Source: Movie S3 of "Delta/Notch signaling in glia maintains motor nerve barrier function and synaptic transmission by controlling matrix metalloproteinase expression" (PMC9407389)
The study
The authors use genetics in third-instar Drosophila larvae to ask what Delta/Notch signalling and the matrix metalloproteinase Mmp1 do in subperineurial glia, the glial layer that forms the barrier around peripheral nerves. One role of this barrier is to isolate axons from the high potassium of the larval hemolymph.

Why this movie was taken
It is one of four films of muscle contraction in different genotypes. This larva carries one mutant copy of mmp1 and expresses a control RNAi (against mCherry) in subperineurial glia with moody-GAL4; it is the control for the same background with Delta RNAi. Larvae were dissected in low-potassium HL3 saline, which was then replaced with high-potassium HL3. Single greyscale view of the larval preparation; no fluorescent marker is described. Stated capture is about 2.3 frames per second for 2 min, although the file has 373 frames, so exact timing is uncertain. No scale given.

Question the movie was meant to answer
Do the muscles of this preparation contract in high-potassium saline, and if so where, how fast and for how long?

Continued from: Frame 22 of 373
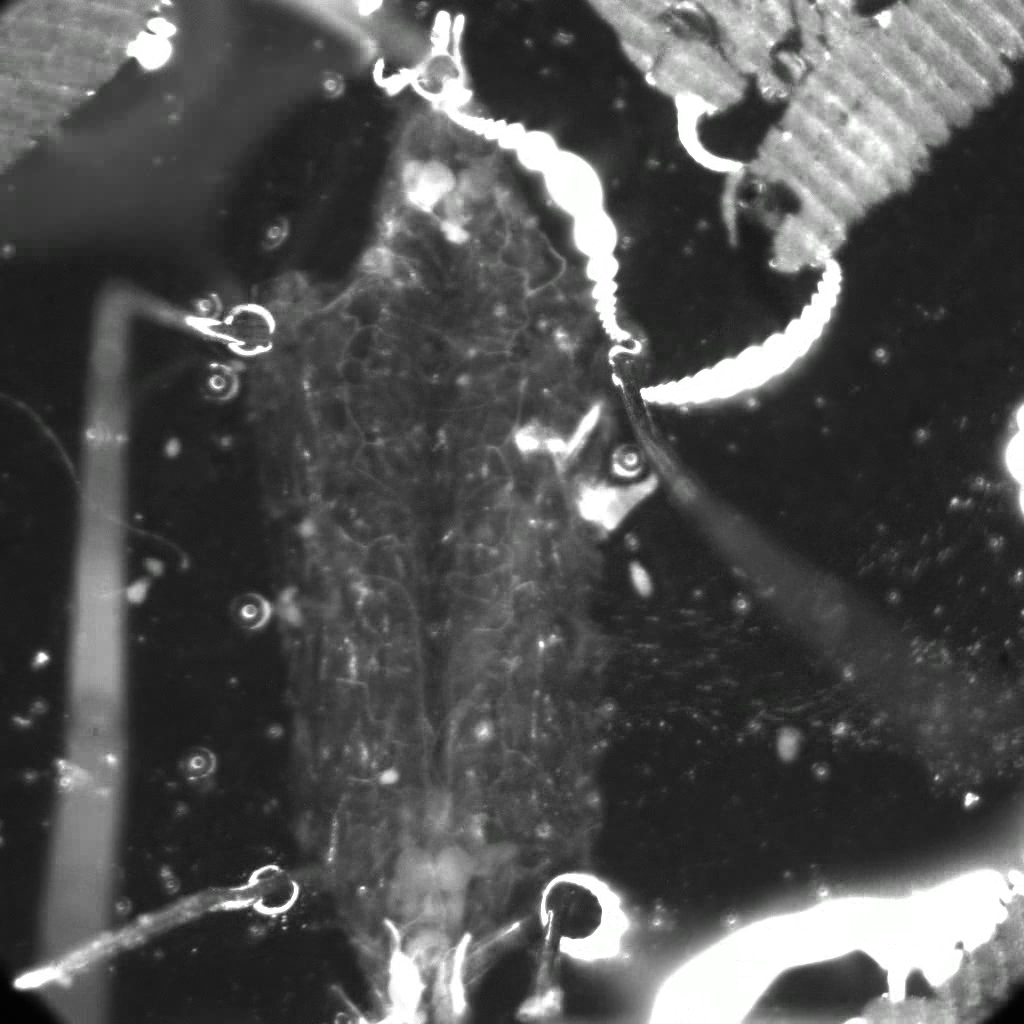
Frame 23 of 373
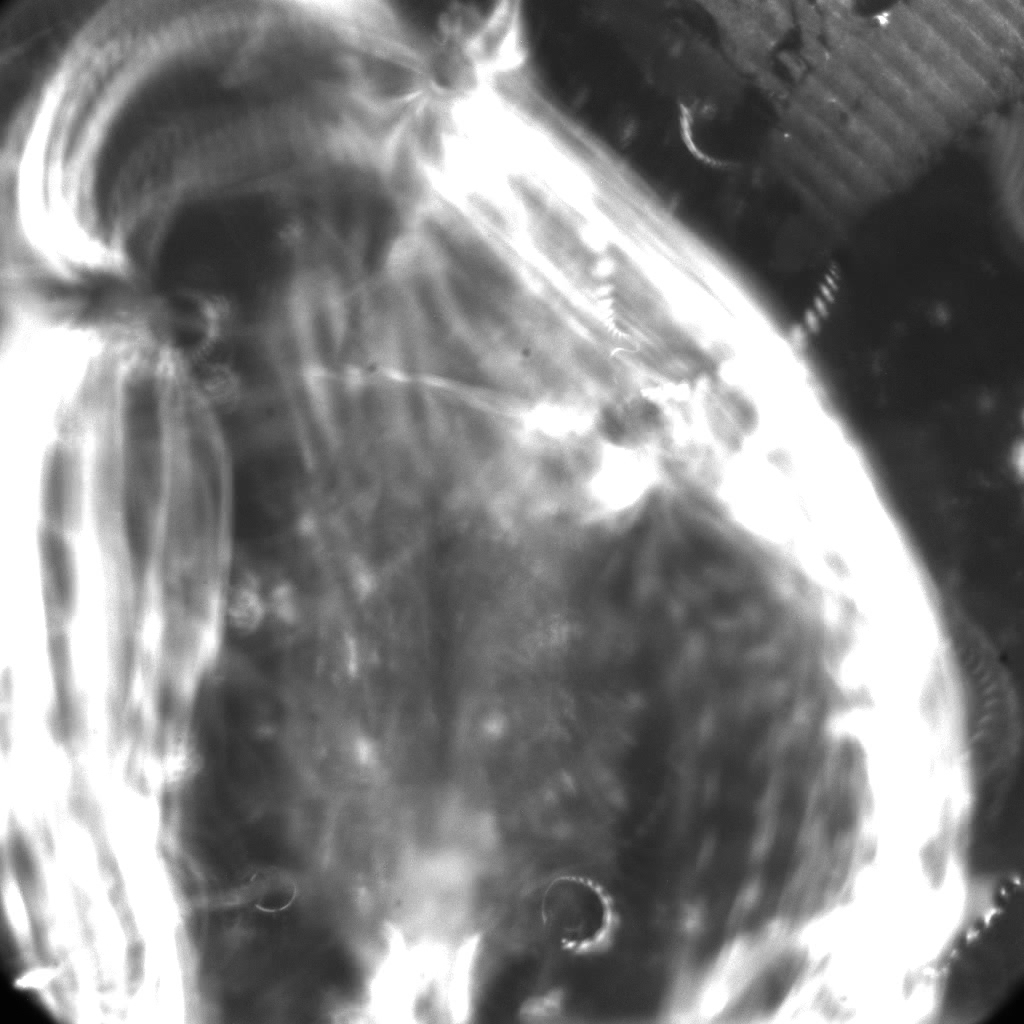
The muscles have probably just met the new saline, but no contraction can be read in this single step, under half a second at the stated rate. A broad, brightly edged fluid front now arcs around the tail and both flanks, snagging at the posterior pins. With the bath previously thinned, and a blurred shape appearing beside the tail one step ago, this is most likely high-potassium saline flooding over the larva, although fluid being sucked away could also bend the surface like this.

The mid-body clump, the spots near the brain and the head end still lie close to their earlier spacing, so the anterior hemisegments have not shortened grossly. The posterior clump and posterior flanks are hidden by refraction, so twitching there could be missed, and the streaks along the flanks should not be read as taut fibres.

If potassium has arrived, exposed muscle membrane should begin depolarising now, while intact subperineurial glia should delay its reaching the axons. Neither response is visible yet, so this is at best the start of the barrier test.

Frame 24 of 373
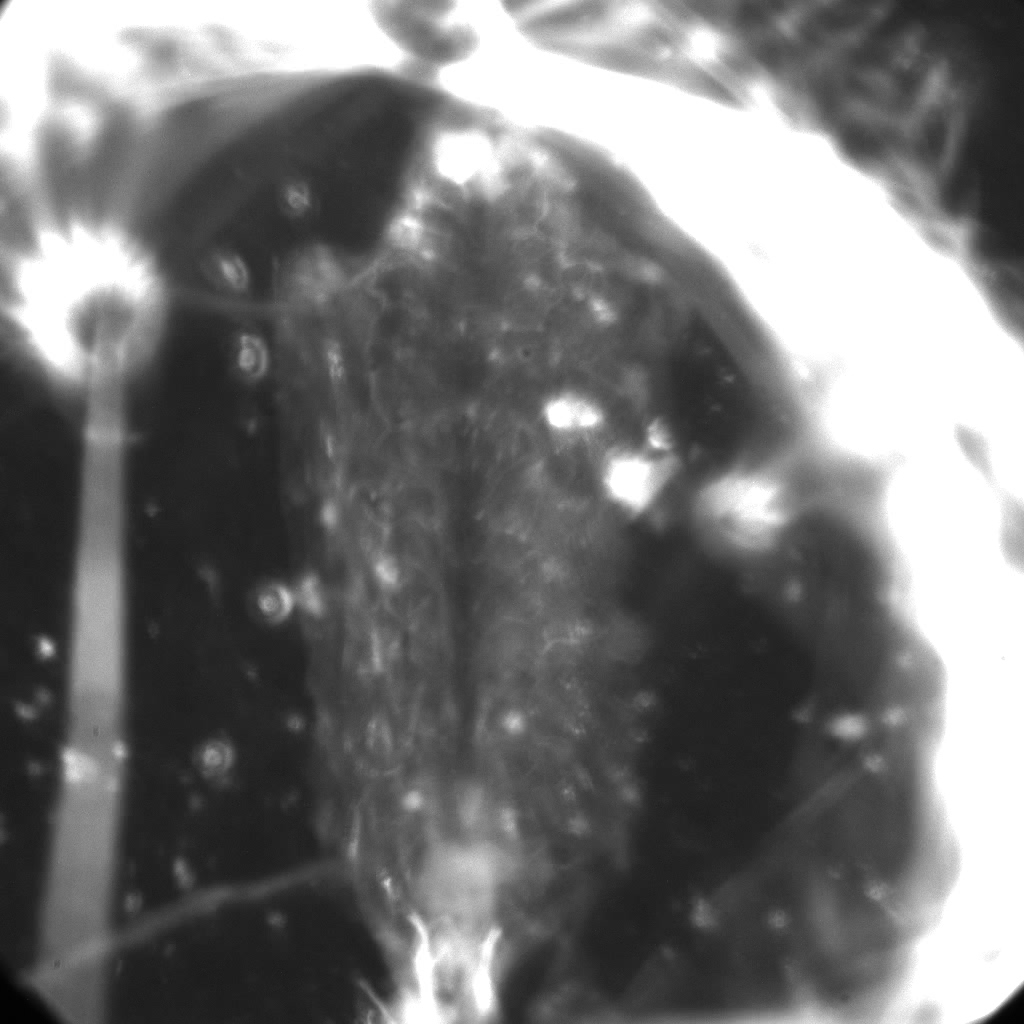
The muscles are now probably bathed in the new saline, yet they still show no contraction in this step of under half a second. The bright fluid edge has moved outward and left a wide clear pool around the body wall, with suspended particles in it, so incoming high-potassium saline is now more likely than withdrawal, although its composition cannot be seen.

The mid-body clumps, the spots near the brain and the head end shift slightly to the same side together while keeping their spacing, as expected if the whole preparation or its image moved rather than fibres shortening. The streaks along the flanks have vanished, so they were refraction, not taut muscle. The posterior clump and posterior margins are visible again, but the previous frame hid them, so a small posterior twitch cannot be excluded.

If potassium is high, muscle membrane may already be depolarising, but mixing and diffusion through the thin fluid beside the tissue could delay it. Continued stillness this early therefore says little about the glial barrier.

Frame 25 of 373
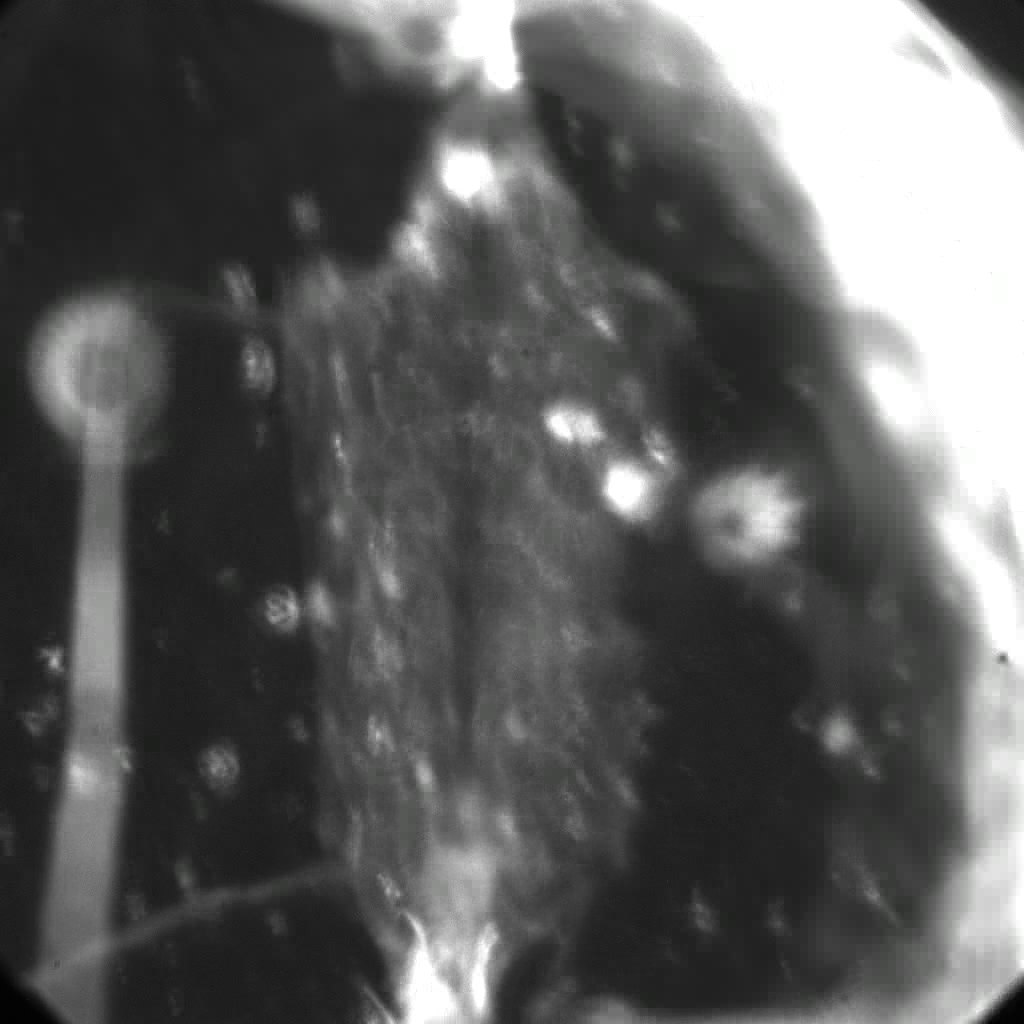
The posterior muscles are probably now fully covered by the incoming saline, but they show no convincing contraction in this step of under half a second. The fluid edge has cleared the tail and one posterior corner and retreated further from the opposite flank, exposing a shoulder of body wall that glare and refraction had obscured.

The posterior clump moves slightly toward the head, the mid-body clumps move less and the brain barely moves, which could be mistaken for posterior fibres shortening by 2-3%. Particles lying off the animal beside the mid-body shift by similar amounts, however, so the changing fluid surface explains this better than muscle force. Smeared spots could still conceal a small twitch.

If the saline is high in potassium, exposure should now be more even along the body. Exposed muscle membrane may be depolarising, but diffusion to the fibres and nerve sheaths has had little time, so the glial seal remains untested.

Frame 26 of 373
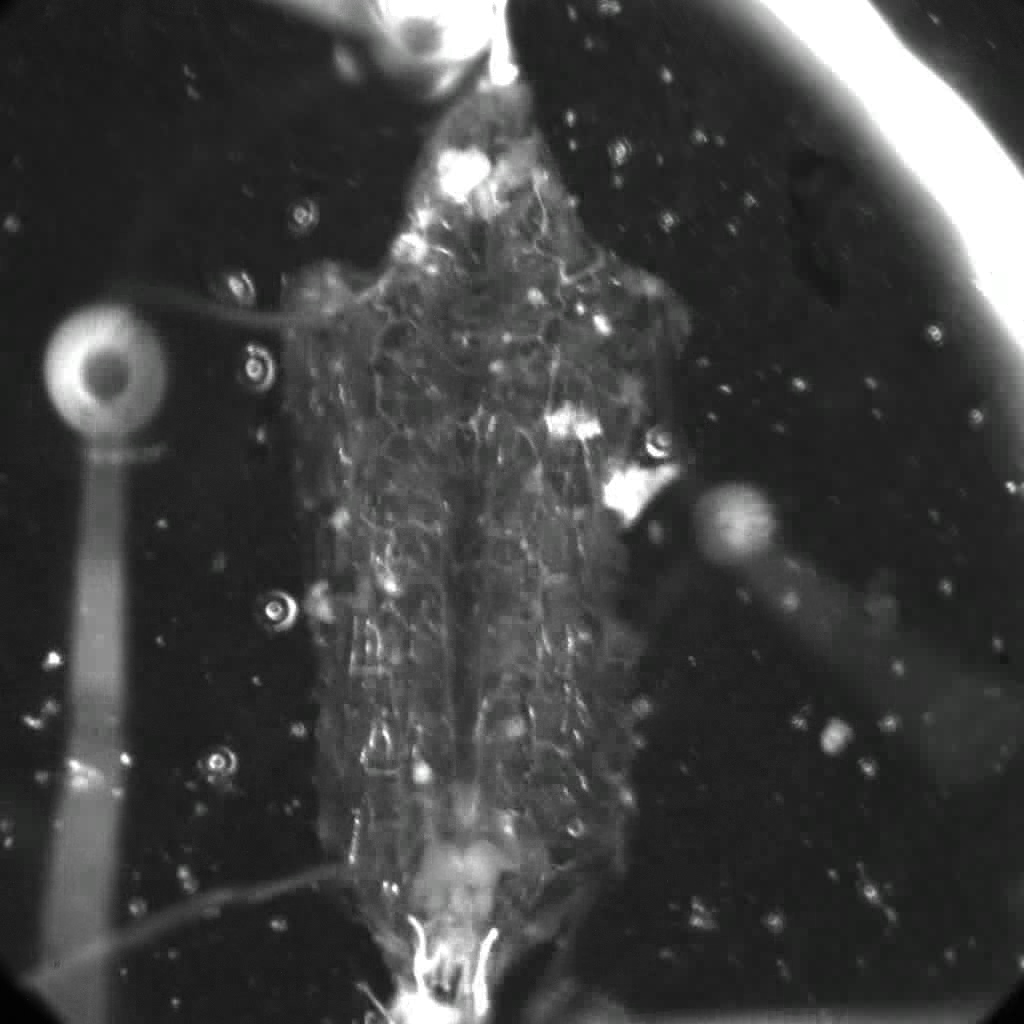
The body-wall muscles still hold their length as the new saline settles over them, and now a small contraction would be far easier to see. The surface has flattened enough to resolve fine tracheal branches repeating along the hemisegments. The clumps, lateral spots and both ends of the preparation keep their spacing, and neither flank draws in. The apparent reshaping of the flank clump is its outline coming into focus, not fibres pulling it.

The sharper view also shows the motor pathway again: the paired, pale brain lobes taper into the nerve cord along the midline, as at the start, so flooding the dish has not visibly torn the central nervous system from the body wall.

If potassium is high, any depolarisation at the fibres has not yet produced visible shortening. Under half a second is too soon to credit that to intact glia, especially since potassium could also act directly on muscle.

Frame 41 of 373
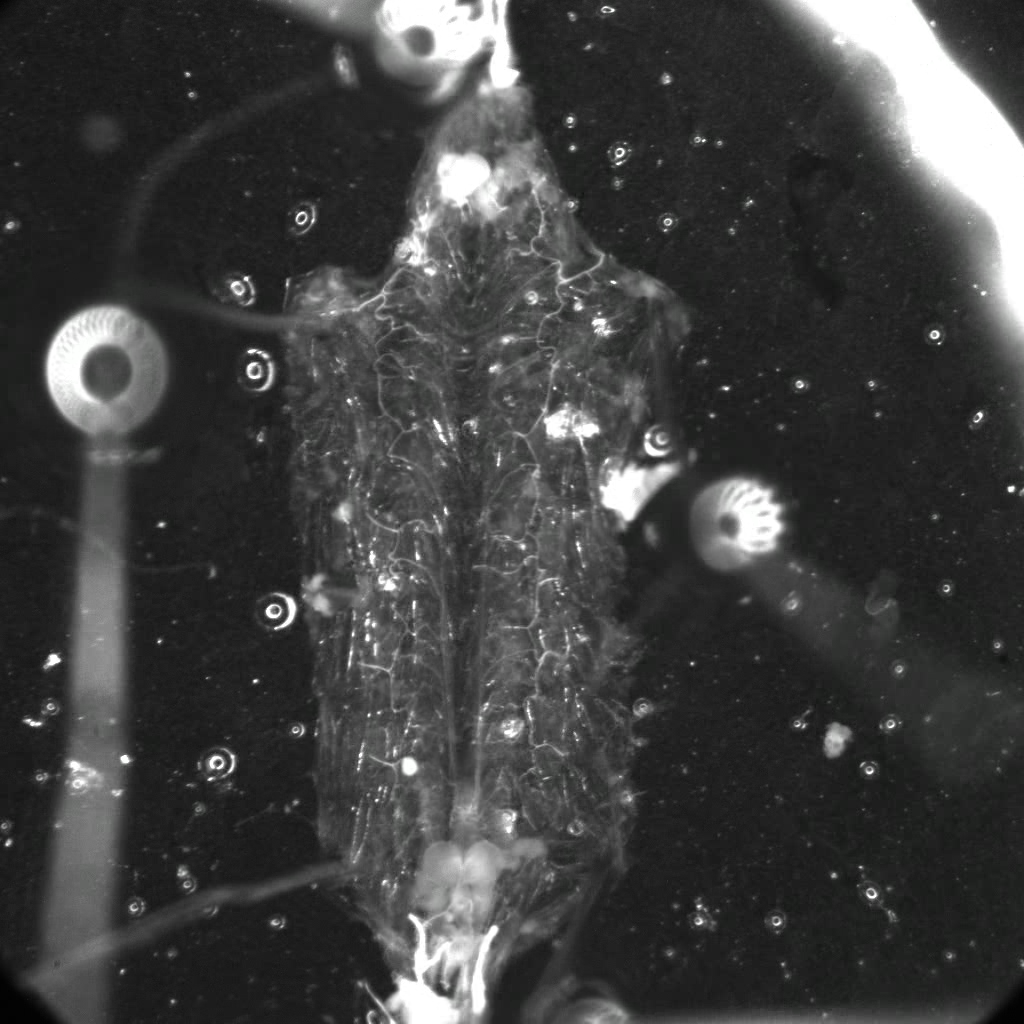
The body-wall muscles keep their overall length for most of these 6.5 seconds at the stated rate, but one flank begins to pull in the last two. There, a mid-body spot moves tailward by nearly 1% of the distance from the posterior clump to a bright landmark near the brain, and that landmark begins to slide sideways. Free particles beside the body stay put, so local fibres are probably starting to shorten, about 6 seconds after the fluid front arrived. The two landmarks themselves have drawn together by only about 0.4%. Small reflections along the fibres change throughout, which could mean weak twitches or settling optics.

The settled surface resolves two rounded brain lobes, with fine probable segmental nerves running back from them along the midline, so a motor pathway is available for testing. The incoming fluid probably reached posterior hemisegments first.

A slow local pull at this delay could be potassium acting directly on muscle membrane, or the first recruitment of motor axons as the bath mixes. It does not yet test the glial barrier.

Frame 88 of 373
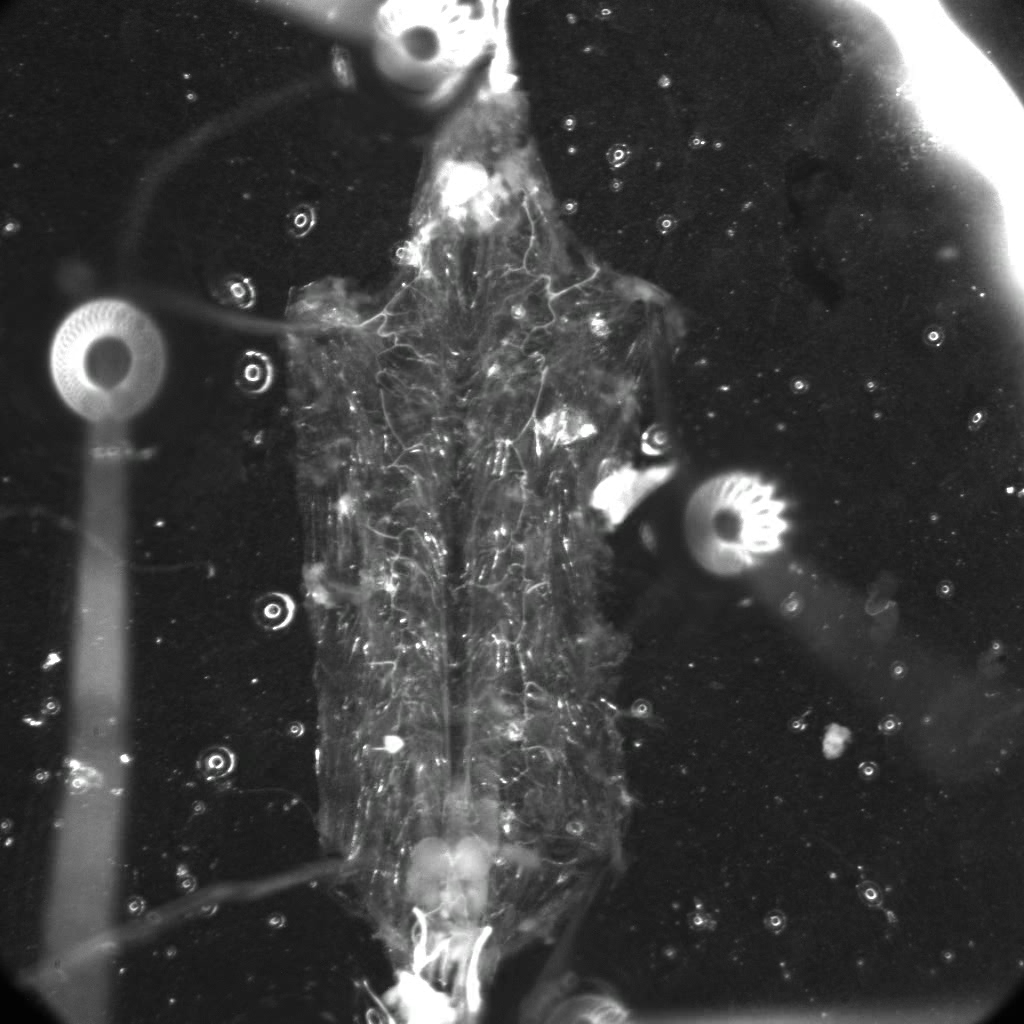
The body-wall muscles now shorten along their whole length, the first large contraction in this preparation. A bright landmark near the brain moves tailward and the posterior clump moves headward, reducing their spacing by about 5%. One flank, the one carrying the mid-body clump, and its tracheal trunk draw toward the midline by about 5% of body width. Free particles beside the body stay almost fixed, so a changing fluid surface does not explain this. The brain lobes shift sideways, probably carried by the tissue.

About three quarters of the shortening builds in the first 10 seconds at the stated rate, and it then levels off and is held. Within that held length the clump-bearing flank does not rest: its mid-body drifts tailward, then reverses in the second half and swings headward by nearly 3%. Tracheal branches and fibre reflections crowd and rearrange in several hemisegments, but no travelling wave is clear.

The slow, maintained pull suggests sustained depolarisation as potassium mixes in, acting on muscle membrane directly, on motor terminals, or both. The reversing swing hints that some fibres tighten while others yield, which changing motor drive would explain, but shortening alone does not show firing.

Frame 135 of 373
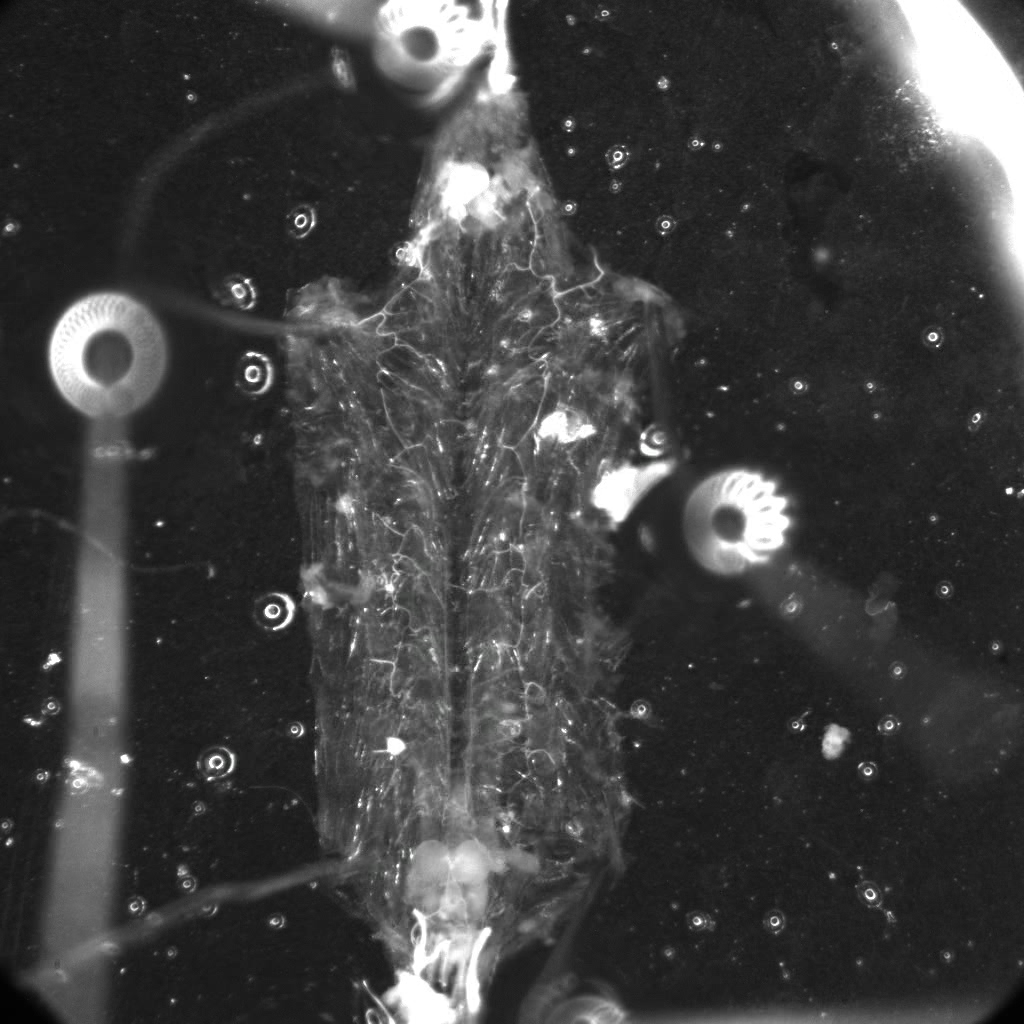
The muscles hold the overall shortening for about 20 more seconds at the stated rate, but the interval ends with an abrupt change in how they work. At first the clump-bearing flank eases slowly tailward by 2-3% of the distance between the posterior clump and the landmark near the brain, over about 11 seconds, then creeps back headward. In the last few frames both flanks jerk headward together by about 1% within some 1.7 seconds, about three times faster than the creep before it. Particles resting beside the body stay put, so this is muscle force rather than a tilting fluid surface.

The slow swing shows tension being passed between fibres along a body wall whose ends barely move. The bilateral jerk is different in kind: fibres on both sides of the midline, over most of the body length, switch on nearly at once.

Sustained depolarisation of muscle membrane could hold the background tension. A sudden, synchronous pull on both sides is easier to explain by a burst of motor output from a nervous system whose axons still conduct, as sealed glia would allow. One burst does not prove that, and a suspended particle drifting toward the body shows that local potassium may still be changing.

